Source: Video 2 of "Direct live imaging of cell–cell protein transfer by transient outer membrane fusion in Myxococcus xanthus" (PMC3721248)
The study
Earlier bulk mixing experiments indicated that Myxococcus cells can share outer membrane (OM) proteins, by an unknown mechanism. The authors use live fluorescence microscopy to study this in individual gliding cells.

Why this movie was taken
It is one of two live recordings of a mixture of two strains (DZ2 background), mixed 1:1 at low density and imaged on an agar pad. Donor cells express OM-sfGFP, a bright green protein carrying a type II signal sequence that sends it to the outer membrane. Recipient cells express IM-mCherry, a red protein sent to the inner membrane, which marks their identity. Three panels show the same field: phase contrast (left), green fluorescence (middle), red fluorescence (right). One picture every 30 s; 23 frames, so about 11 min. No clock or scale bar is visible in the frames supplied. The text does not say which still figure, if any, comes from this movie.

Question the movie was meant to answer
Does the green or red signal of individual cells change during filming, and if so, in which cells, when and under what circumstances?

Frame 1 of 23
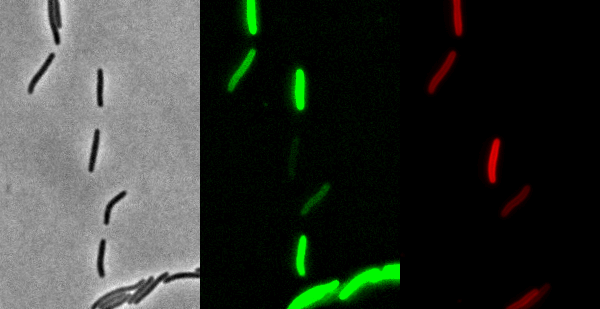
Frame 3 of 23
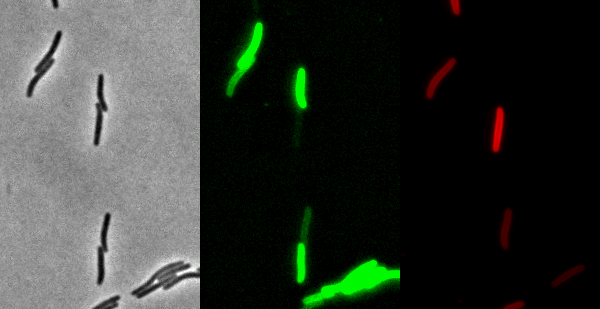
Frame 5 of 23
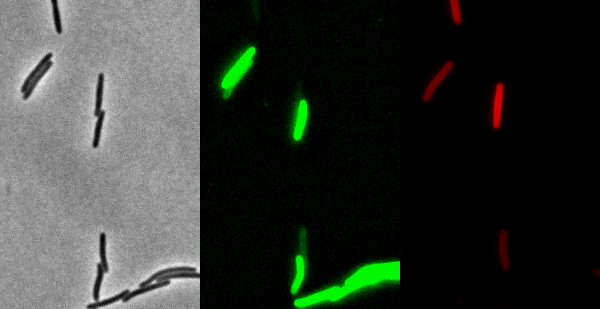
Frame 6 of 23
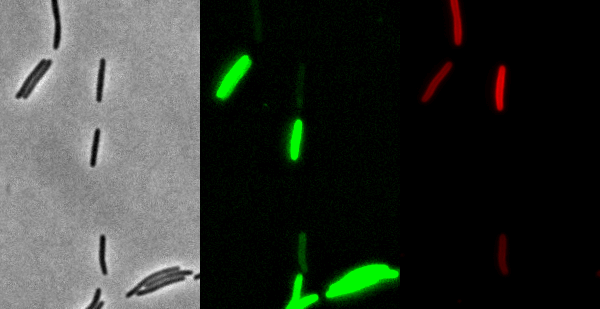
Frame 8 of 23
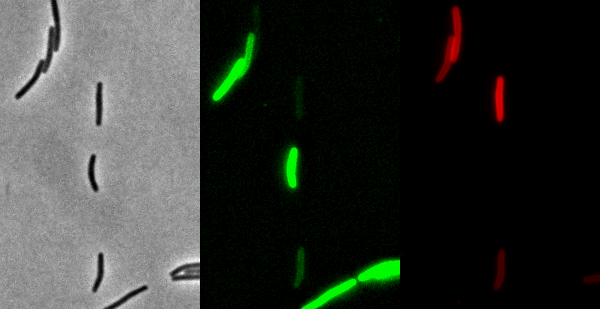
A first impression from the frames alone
One recipient gains sfGFP in one of two encounters with the same donor and keeps it. The cell is barely labelled through frame 10, is brighter on its exposed far half at frame 12, and is evenly brighter when isolated at 14-16, at roughly twice its starting level. It stays so to the end without an evident mCherry rise. The earlier side-by-side pass with the same donor (frames 3-5) left little change. Fixed donor-recipient compatibility therefore cannot alone explain the outcome. A probabilistic connection, a changed cell state or a different contact face or duration are possible. The authors' arrowhead marks the second pass, but the contrast with the failed first pass is the less obvious point.

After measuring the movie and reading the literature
Same two bacteria: second touch transfers, first doesn't
One red Myxococcus cell brushed past the same green neighbour twice and clearly picked up green outer-membrane protein only the second time, which the authors themselves show and state in a supplementary figure.

What could not be tested comes first: TraA was not imaged, the donor is saturated, and only one pair meets twice in view. The cause of success or failure is therefore not measured here.

Myxococcus cells can share outer membrane proteins when they touch. In this film one red recipient glides past a bright green donor, reverses, and passes it again. The first reader said that only the second pass labels it. In 1 of 2 passes of this one pair, that is what the pixels show. With the donor clear of the cell, the recipient's green sum is about 6,900 before, 7,900 between and 20,300 after the passes; empty-background placements scatter with an SD of about 450. The second step is large. The first, about 1,000, is unresolved, and the level after it equals that of another unlabelled recipient. The rise is first visible at frame 12. Red does not rise, neighbours are flat and the halo is negligible, so optical artefacts do not explain it.

Counting every scorable donor-recipient encounter in the field gives 1 transfer in 5, so a pass without transfer is not special to this pair.

Against the reader's details: the fold is a display ratio, since background is clipped; the signal is not shown to be even along the cell, and the channels are offset by amounts that vary by frame; persistence is clean only to frame 18 and again at 23.

The interpretation holds for this pair: one pair with both outcomes cannot be permanently incompatible. The passes had similar summed overlap (55 and 57 px-frames), with about 10 px uncertainty and a higher peak in the second; the recipient lay left of the donor first and right of it later. Chance, side, closeness or state all remain open.

It is not new. Figure 2-figure supplement 1D is this sequence, and its legend says transfer is 'only observed during the second contact'. The text says unlabelled cells 'do not systematically acquire fluorescence' on contact, and Figure 4C notes the same. In the other movies, unlabelled touching cells appear in 2 of 3, but a fail-then-succeed pair in none; Video 1 shows only a lag.

The nearest later work shows TraA clusters forming within 30 s of contact, followed by transfer, and asks why contact alone fails. What remains beyond the paper is the measurement, the small count, and an untested remark about contact side.

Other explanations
1) Contact side: recipient left of donor in pass 1 (frames 4-5: -3.9, -2.5 px), right in pass 2 (+6 px). n=1, untested; about 25% as the deciding factor. 2) Longer or closer contact in pass 2: row overlaps 2/25/28 versus 8/37/12 px, sums 55 and 57, but the second has the larger peak, and sampling and channel lag leave roughly 10 px uncertainty; phase shows nearly full overlap in both. Duration is not supported, but not excluded; 20%. 3) Changed cell state between passes: untestable here; 10%. 4) Small transfer in pass 1: +1,050, unresolved; core signal afterwards equals the unlabelled top-left recipient, which speaks against it; 10%. 5) Halo, exposure, bleed-through, focus: flat neighbours, no red rise, mirror halo near zero; <2%. 6) Vesicle or slime uptake: timing follows the pass; <3%, not tested directly.

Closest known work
PMC3721248 (opened, source): same event, same cells, same contrast; nothing conceptual is left, only my numbers and the 1-of-5 count. PMC6626042 (opened, passages): TraA foci form within 30 s of contact, transfer follows, foci vanish on separation; same process, no failed-then-successful pair in the passages read. PMC12045341 (opened, passages): few-molecule TraA junctions, and contact alone insufficient because membranes repel; no repeated-pass pair in the passages read. PMC3325183 (not opened, abstract): TraAB needed in both donors and recipients.

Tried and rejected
Corrected from my first draft: (a) I had blamed the top-to-bottom green gradient largely on a fixed 2-3 px channel offset; the independent end measurement shows offsets of 1-5 px that vary by frame, so the gradient is left unexplained. (b) I had left out the top-left recipient; measured, it stays flat across donor contact. Its identity through frames 14-16 at the field edge rests on position and red level, but each encounter is scored on the level after it. (c) I had called Video 1 a possible earlier failed pass; a check shows one near-continuous encounter, so it is only a lag. Phase-mask quarters fail because the cell moves between channels (frame 18 mask merged). Donor loss not testable (saturated). The R-dim upper-left recipient (frames 1-10) cannot be scored, being hidden by the donor.

